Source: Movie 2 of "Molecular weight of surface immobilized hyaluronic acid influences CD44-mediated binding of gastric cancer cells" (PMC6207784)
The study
The authors coat tissue culture polystyrene with a poly-L-lysine layer and then a crosslinked layer of hyaluronic acid (HA) of 6.4, 752 or 1500 kDa. They test how two human gastric cancer cell lines, AGS and MKN45, behave on these surfaces, and what the HA receptor CD44 does in it.

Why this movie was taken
It is one of ten movies from the single-cell motility assay (two cell lines, three HA sizes, plus poly-L-lysine and bare polystyrene controls). This one shows AGS cells on the 752 kDa HA surface. It is a single greyscale transmitted-light view with no fluorescent marker, taken live with a 40X objective at 37 °C and 5% CO2. The methods give one image per minute for 60 min, but the file has about 122 distinct frames, so the time per frame is unsure. The time between seeding and filming is not stated. No clock or scale bar is visible in the first and last frames.

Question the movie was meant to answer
Do individual AGS cells move on this surface, and if so how much and along what paths?

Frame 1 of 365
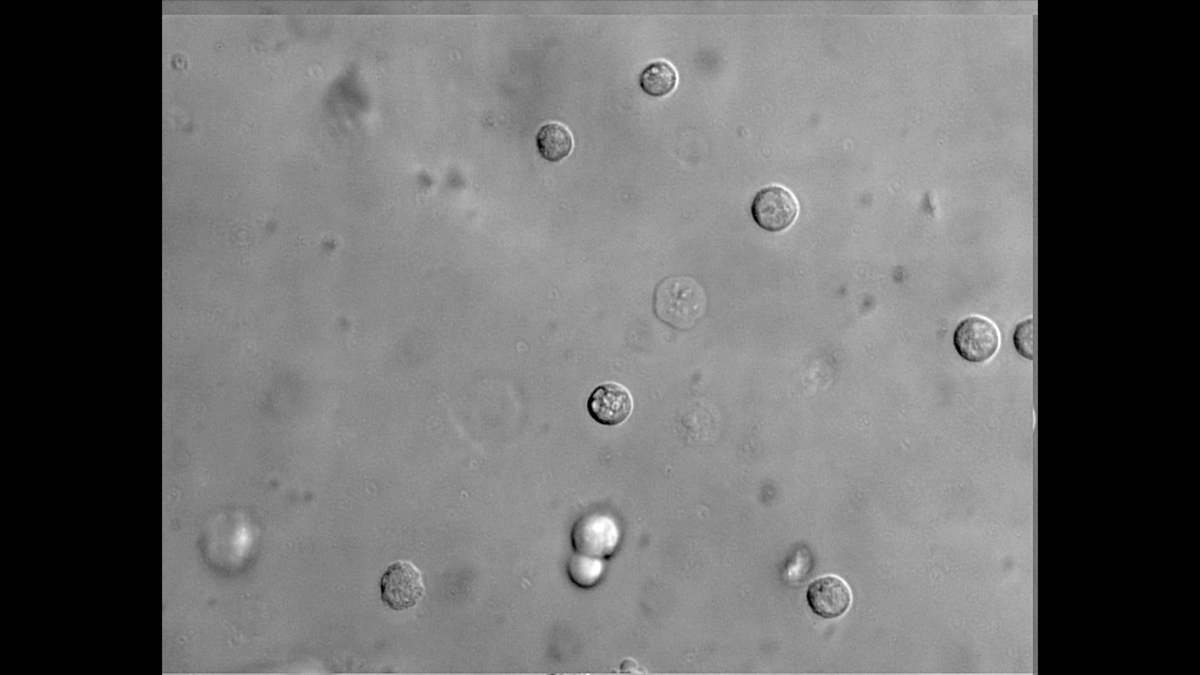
AGS cells are gastric adenocarcinoma epithelial cells that, on ordinary culture plastic, bind adsorbed matrix proteins through integrins, flatten and push out actin-rich lamellipodia to crawl. Here they meet crosslinked 752 kDa hyaluronic acid over poly-L-lysine. HA is a hydrated, negatively charged polysaccharide that generally resists protein adsorption, so it offers integrins little to grip; CD44, which binds HA and connects to cortical actin through ERM proteins, is the likely alternative handhold. The experiment asks whether that contact lets single cells hold on, pull and travel, or leaves them tethered or loose.

At the start, most cells are isolated and nearly spherical, with smooth, sharp rims and no lamellipodia, leading edge or tail, so cortical tension dominates and none shows front–rear polarity. That fits weak adhesion, but also recent seeding, and one frame cannot separate them. The cells are not all alike: one near the centre is pale, flat and faintly angular, either spread thin or a dying cell that has lost its contents; the cell below it holds large vacuole-like inclusions; another, low in the field, has a rough, ruffled or blebbed surface. A bright, defocused pair probably sits above the focal plane, perhaps loosely held or floating.

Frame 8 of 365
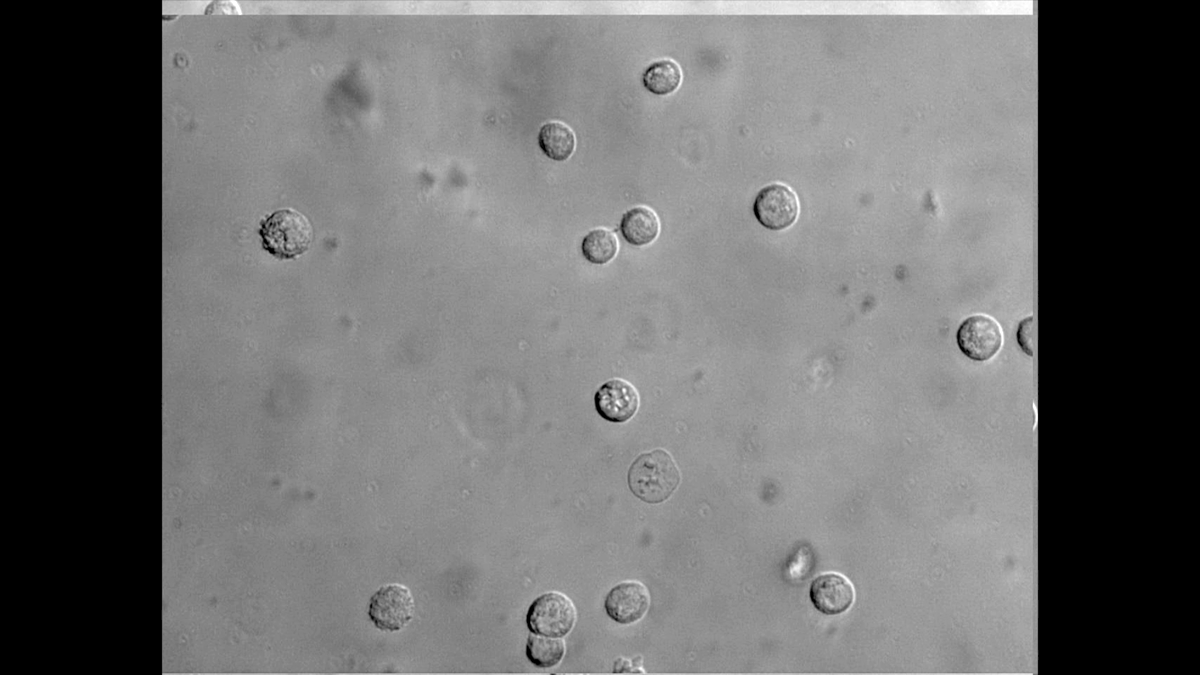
Cells are still raining down onto the hyaluronic acid, and the large displacements here look passive rather than crawled. In one abrupt step between images, the bright doublet comes into focus about two diameters off, so it was indeed above the surface and has sunk. A rough-surfaced cell, another smooth cell and a pair of small cells also appear in the focal plane, probably from suspension. The pair is not pressed together: a fine strand with a dark knot midway seems to span a narrow gap, perhaps a membrane tether or a leftover division bridge.

The pale cell near the centre is gone, and a very similar one lies about four cell diameters away, below the vacuolated cell. If it is the same cell, it is unattached, so my "spread thin" reading is unlikely and a dying, emptied cell fits better. The rough cell low in the field shifts by about half a diameter without a leading edge, suggesting weak attachment. Most other round cells keep their places relative to marks on the substrate, apparently held, perhaps by CD44, without spreading.

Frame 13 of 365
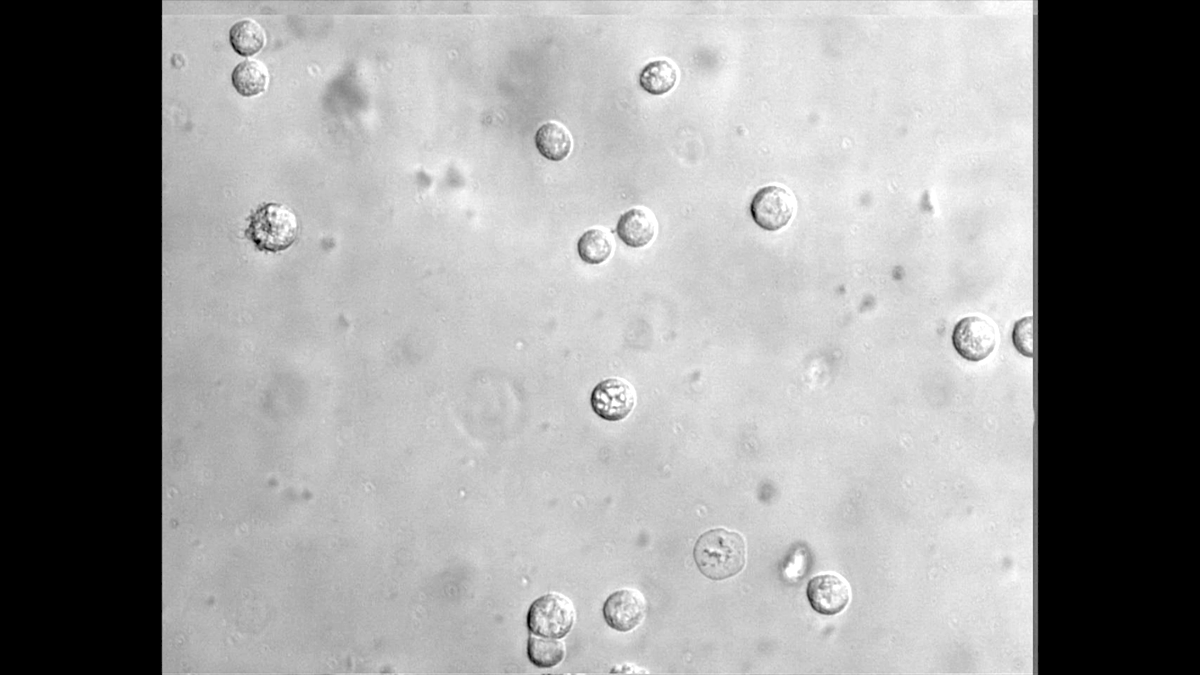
Attachment still separates these AGS cells: most stay put, while a few loose ones are displaced without spreading. The pale, probably dead cell has travelled about two diameters further from the vacuolated cell, with no protrusion or tail, so it is almost certainly rolling or drifting in the medium. The rough cell low in the field has gone, which supports its weak attachment, and a touching pair now lies in the upper corner, probably carried in or settled.

The rough cell at the opposite side moves only a fraction of its diameter, toward the side where its fringe of short projections is most obvious. Those could be filopodia probing the HA or blebs on a stressed cell; one small step cannot show that they pull it. One round cell low in the field also slips slightly. The rest shift only as much as the substrate marks, which is stage drift. The vacuolated cell's inclusions look coarser, perhaps from fusion or rotation.

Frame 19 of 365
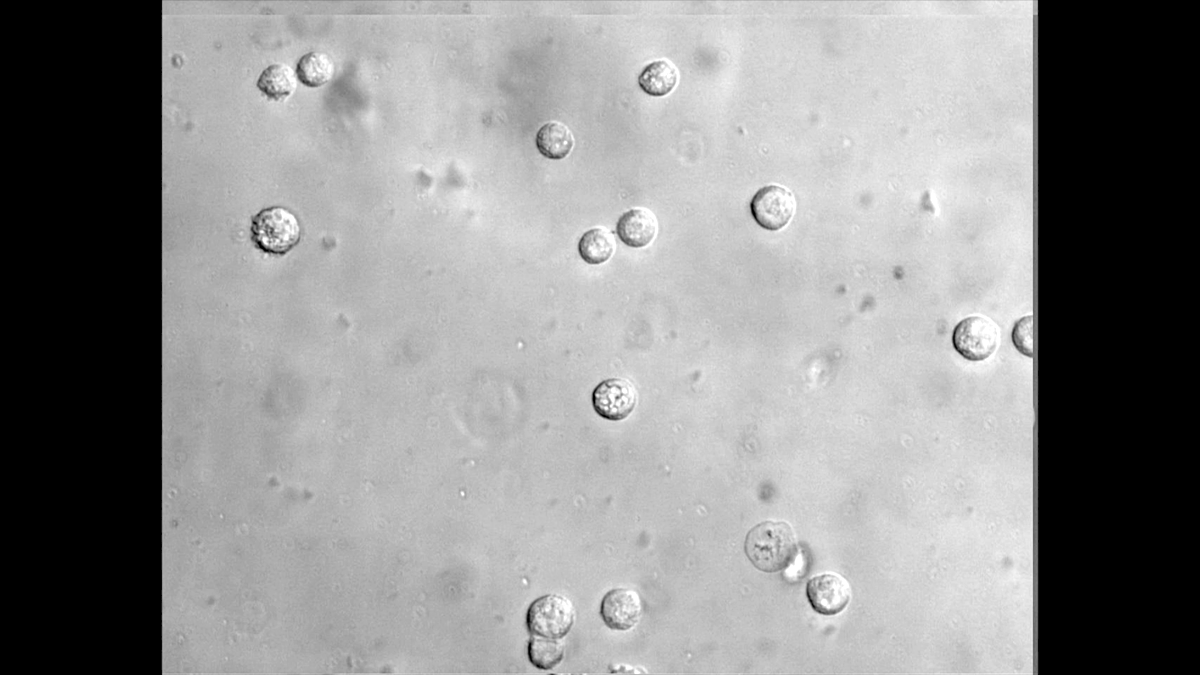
The cells that move most here are held more firmly to each other than to the HA. The touching pair in the upper corner has travelled about one cell diameter and swung to a new orientation while staying together, with no leading edge. That suggests rolling or drifting in the medium, with the cell–cell bond stronger than any CD44–HA contact. One partner now shows a fringe of short projections, either newly formed or turned into view.

The pale, probably dead cell drifts about one diameter further, up against a bright particle. The rough cell's fringe has shortened and its body has shifted slightly back, away from that side. This reversal argues against steady pulling and fits blebs or projections being withdrawn on a wobbling cell. The slipping round cell low in the field moves slightly again.

The vacuolated cell shows many small, round inclusions again, so the fusion I suggested is unlikely; rotation or focus explains it better. The remaining cells stay round and in place.

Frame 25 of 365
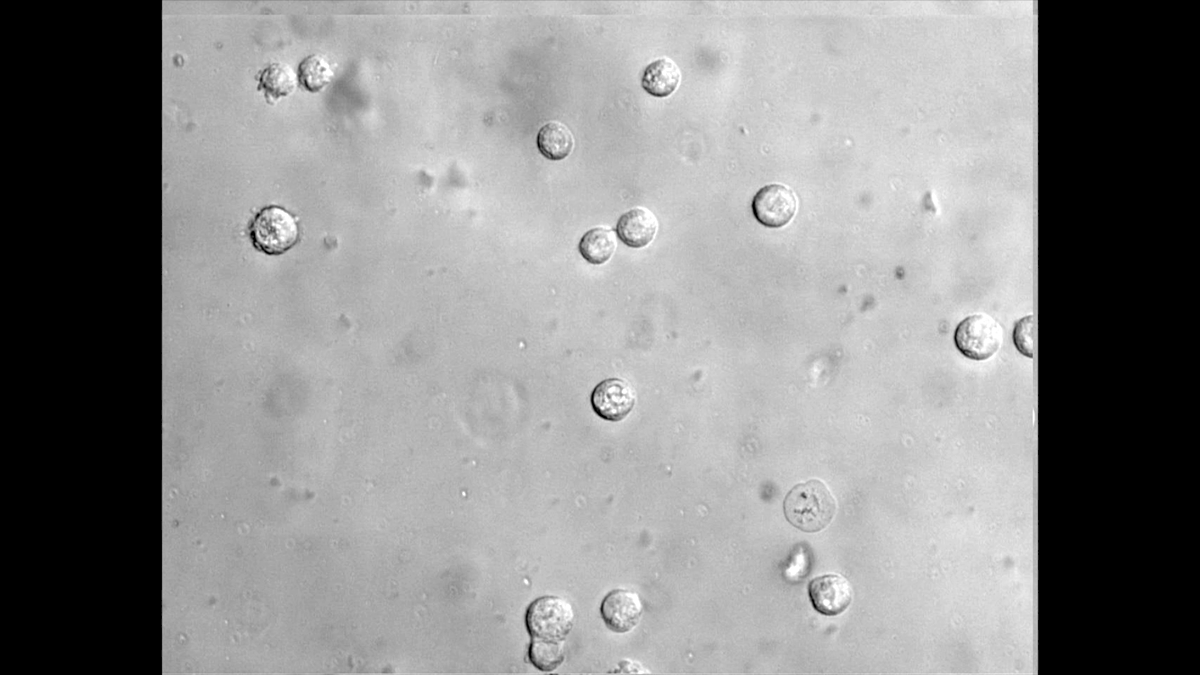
The motion that looks like cell activity is now at the cell surface, while real displacement is still limited to a cell that is not crawling. In the touching upper pair, the fringed cell's projections have become longer and more distinct, and its partner has gained short ones on its outer side, though neither body travels appreciably. The rough cell's fringe now shows around more of its rim, without a dominant side. Such scattered projections fit filopodia testing the HA, perhaps through CD44, or blebs where the membrane lifts from the cortex; transmitted light cannot separate these. Either way, no front has formed.

The pale, probably dead cell leaves the bright particle and moves about one diameter. Its path bends toward the upper edge, so it comes no nearer to the vacuolated cell overall. Its dark internal clumps keep their arrangement and orientation, so it slid rather than rolled in this step, and the turn without any front suggests a shifting medium current.

The vacuolated cell's inclusions look coarser again without the cell travelling, consistent with focus or rotation. The other cells remain round and held.

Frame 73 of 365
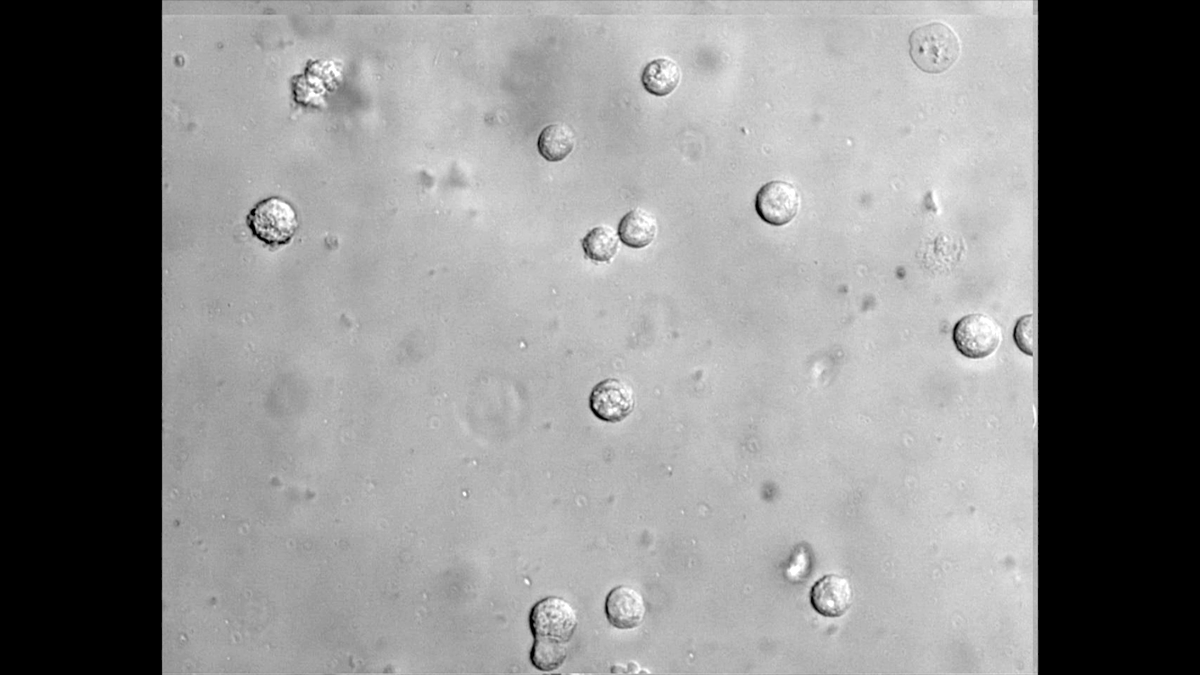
Blebbing now dominates the activity of these AGS cells, without giving them traction. The rough cell pushes out a rounded, clear-looking bulge on a narrow neck, draws it back toward the body, then shows smaller blebs around its rim and ends smoother, almost where it began. That shape and reversal favour blebs over filopodia, at least for this cell: probably actomyosin pressure lifts membrane off the cortex, then actin and ERM proteins rebuild beneath it.

The upper pair pivots and packs closer together, and both cells end lumpy and lobed. Vigorous non-apoptotic blebbing or early apoptosis could explain this. The smaller cell of the central pair also gains a short fringe.

The pale cell crosses many diameters toward the upper edge, while a second granular, ghost-like cell or remnant enters and follows a roughly parallel course. Their shared heading points to medium flow. Nearby round cells barely shift, so they are probably tethered, perhaps through CD44–HA bonds, yet remain unspread.

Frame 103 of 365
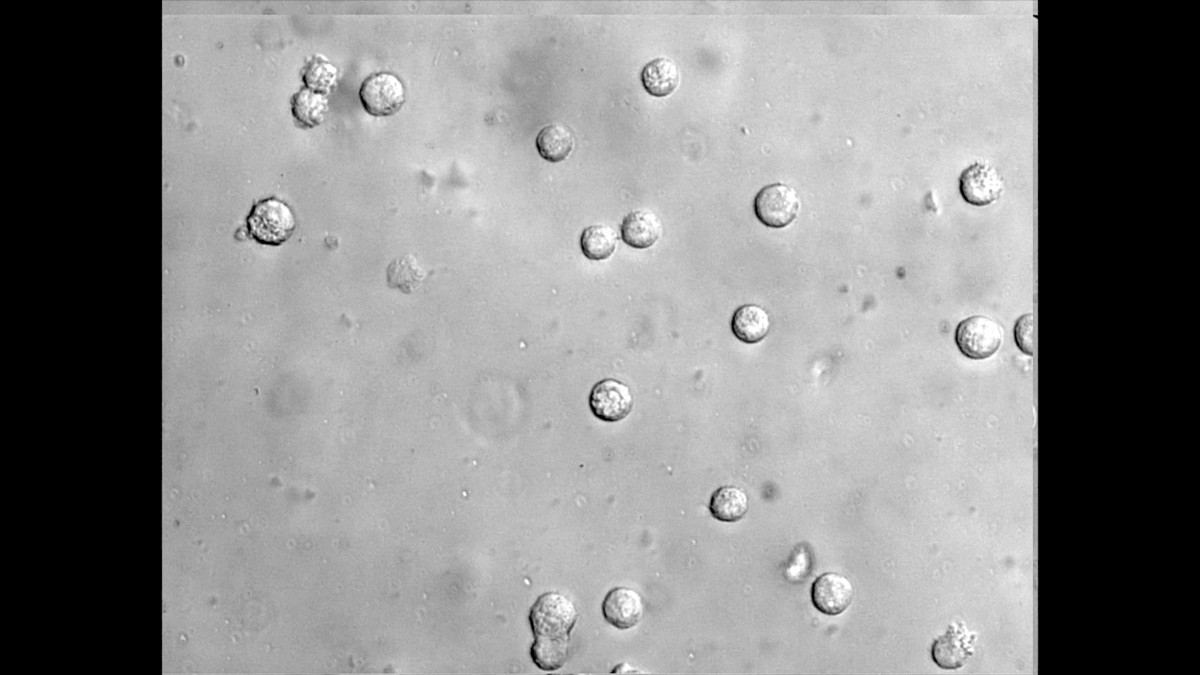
A second wave of cells reaches the hyaluronic acid. Four round cells come into focus within a single one-minute step, after defocused bright bodies had passed above the surface. Cells in medium typically sink a few micrometres per second, so settling between images is plausible, perhaps helped by flow. A fifth, heavily blebbed on one side, comes by another route: it was already in focus at the lower edge one image earlier and is carried inward. The original pale cell drifts out past the upper edge and the granular ghost is also carried away; another pale, lobed one appears near the rough cell.

The rough cell repeatedly extends knobbed bulges on thin stalks, then withdraws most of them while its body stays put, so blebbing still gives no traction. The upper pair tumbles but regains two distinct, rounder bodies. That reversal weakens early apoptosis and favours non-apoptotic blebbing, without excluding stress.

In the central pair, the smaller cell loses its fringe and a narrow gap reopens, but the fine strand with its dark knot still seems to span it. The two therefore probably remain linked, by a membrane tether or division bridge. The other settled cells remain round, with no leading edges.

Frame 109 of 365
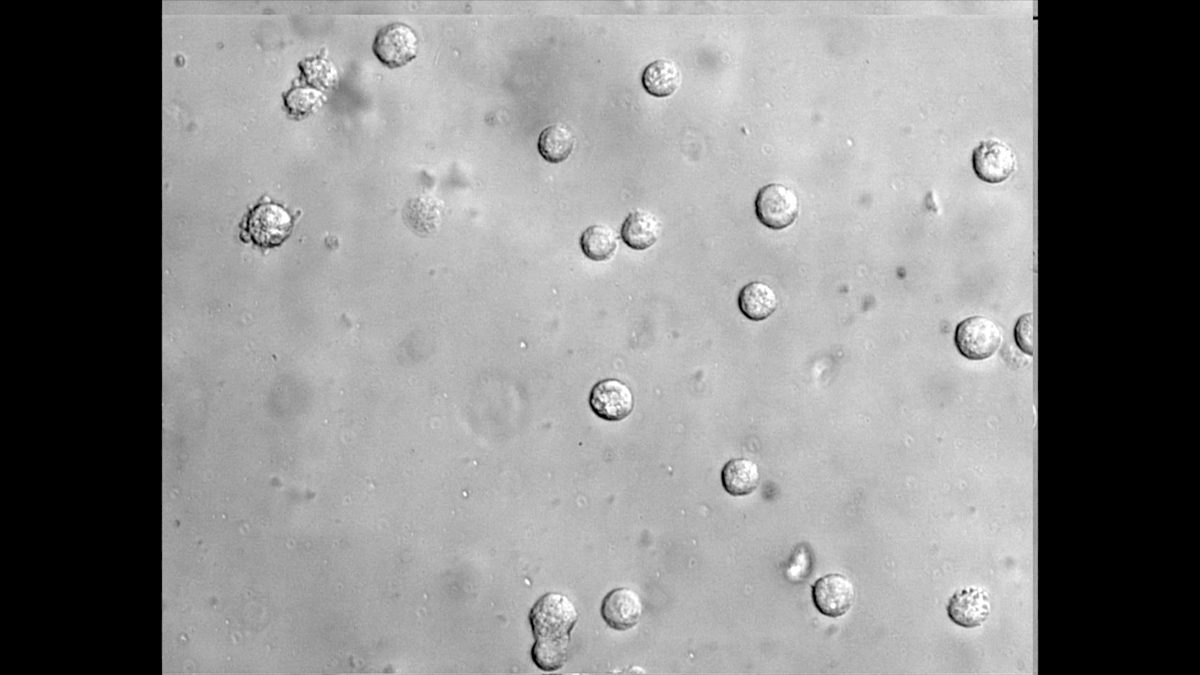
The newly settled AGS cells have not yet gained a firm hold on the HA. Five round cells, apparently the recent arrivals, shift together by roughly half to one diameter, all in nearly the same direction, toward the upper edge. The pale, lobed cell goes the same way and somewhat farther. None forms a leading edge, and their shared heading points to medium flow rather than crawling. The one-sided blebs on the lowest of the five no longer stick out; it is now round with a mottled face, so it either rolled or withdrew them.

The longer-resident cells between them stay put in the same flow. That contrast suggests a tether that strengthens with contact time, probably through accumulating CD44–HA bonds, though lasting differences between cells could also explain it.

The rough cell now carries knobbed blebs around most of its rim, and the upper pair blebs more strongly while pivoting, still joined. Neither the rough cell nor the pair gains a front.

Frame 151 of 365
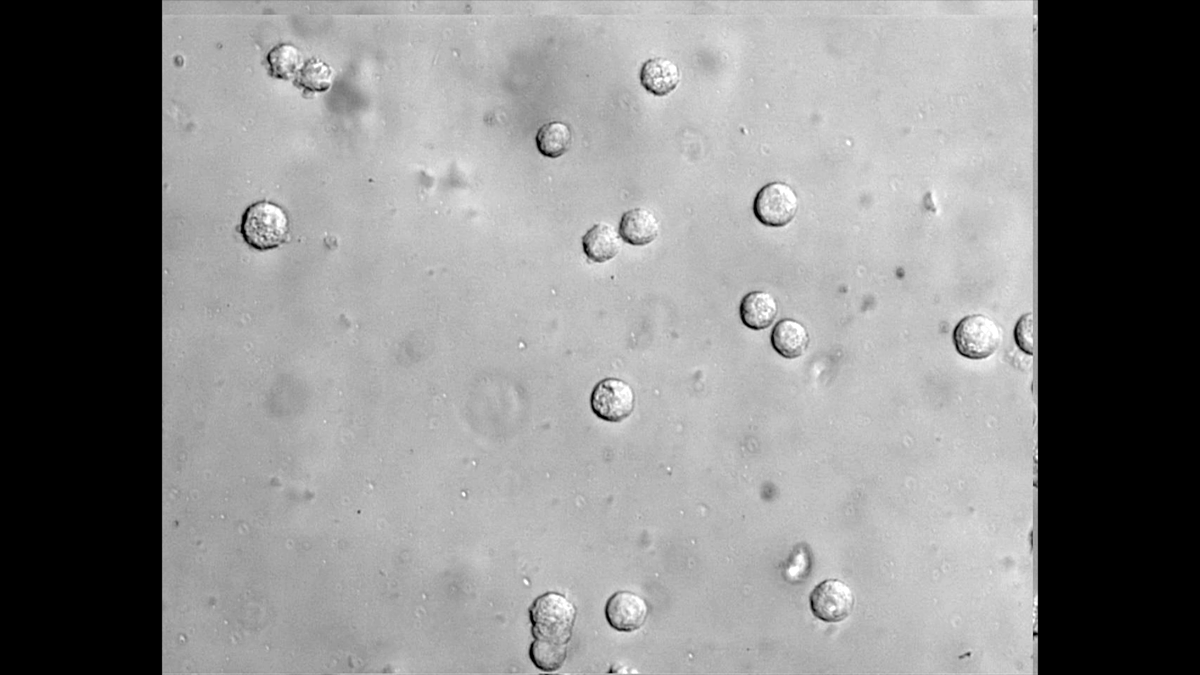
The recent arrivals are still sorting into cells that wash away and cells that stop. The uppermost arrival and the one near the side edge leave the field, and the pale, lobed cell drifts off past the upper edge, all without a leading edge. The mottled cell's blebs come back into view and shift around its rim as it travels out, which supports rolling, although blebs could also form anew.

One arrival has already stopped alone, about two minutes after it appeared, so the HA itself can hold a cell without a neighbour's help. A second round arrival travels about four diameters the same way, then nearly stops beside it, close to touching. Cell–cell adhesion probably helps catch it, though CD44–HA bonds or a lull in flow could also explain the stop. The molecule is probably not E-cadherin, which AGS cells without an added gene do not express [PMC9179447]. The first arrival slips a fraction of a diameter the opposite way, so its hold is not rigid.

The rough cell withdraws most of its blebs and rounds up in place, as cortical actin probably reseals under the membrane. The upper pair swings and hops about one diameter, still joined. The central pair's gap has closed. No cell has spread or polarised.

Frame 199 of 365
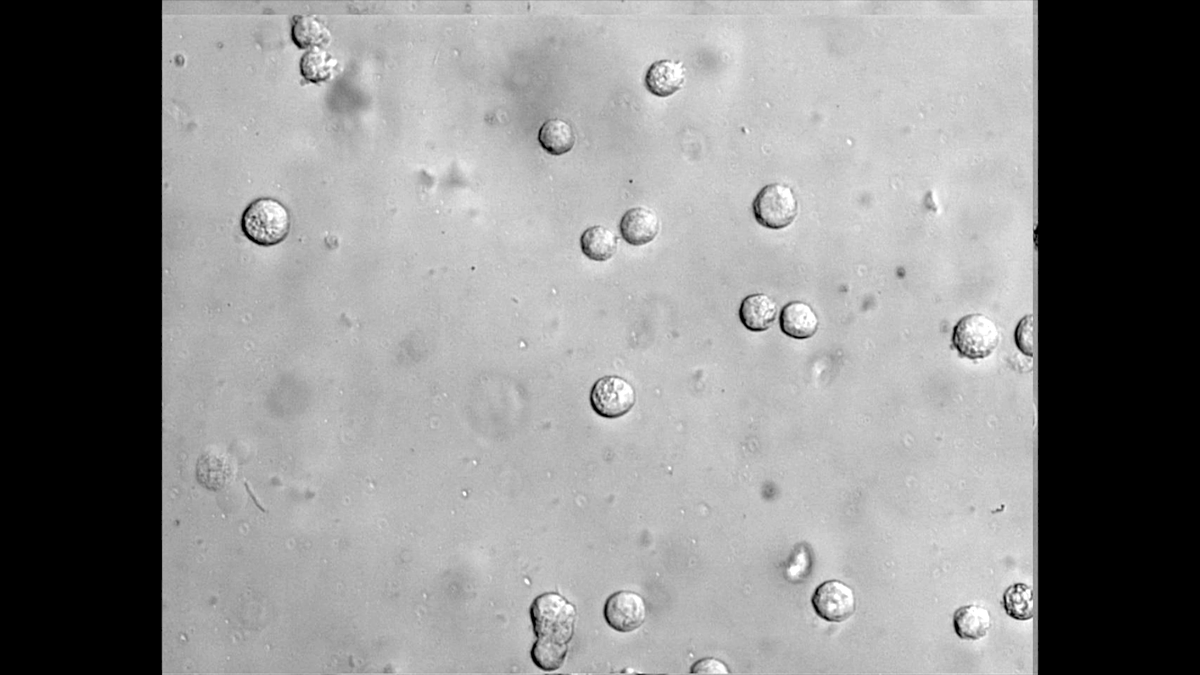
Cell–cell contact is proving a firmer hold than the HA for at least one recent arrival. The round cell that had stopped beside its neighbour swings around it by about 35 degrees, from diagonal to nearly side by side, while the spacing between their centres barely changes. Flow alone would probably separate them, so this strengthens the cell–cell adhesion explanation, though not any one molecule, and shows the arrival is not fixed to the substrate.

Two more cells enter from the lower edge on the same upward heading. The smaller stops soon after entry and holds, while its vacuole-rich companion slides past it and onward. Cells arriving together therefore differ in grip, so contact time alone may not explain tethering. A pale ghost drifts the same way.

Blebbing stops in one cell as it starts in others: the rough cell is now smooth-rimmed, while the uppermost single cell and one near the side edge grow short one-sided fringes without travelling. The settled pair at the lower edge also changes shape in place, the upper cell bulging into broad lobes toward the junction, perhaps large blebs. The upper pair blebs strongly and tumbles toward the upper edge, still joined. No cell has spread or formed a leading edge.

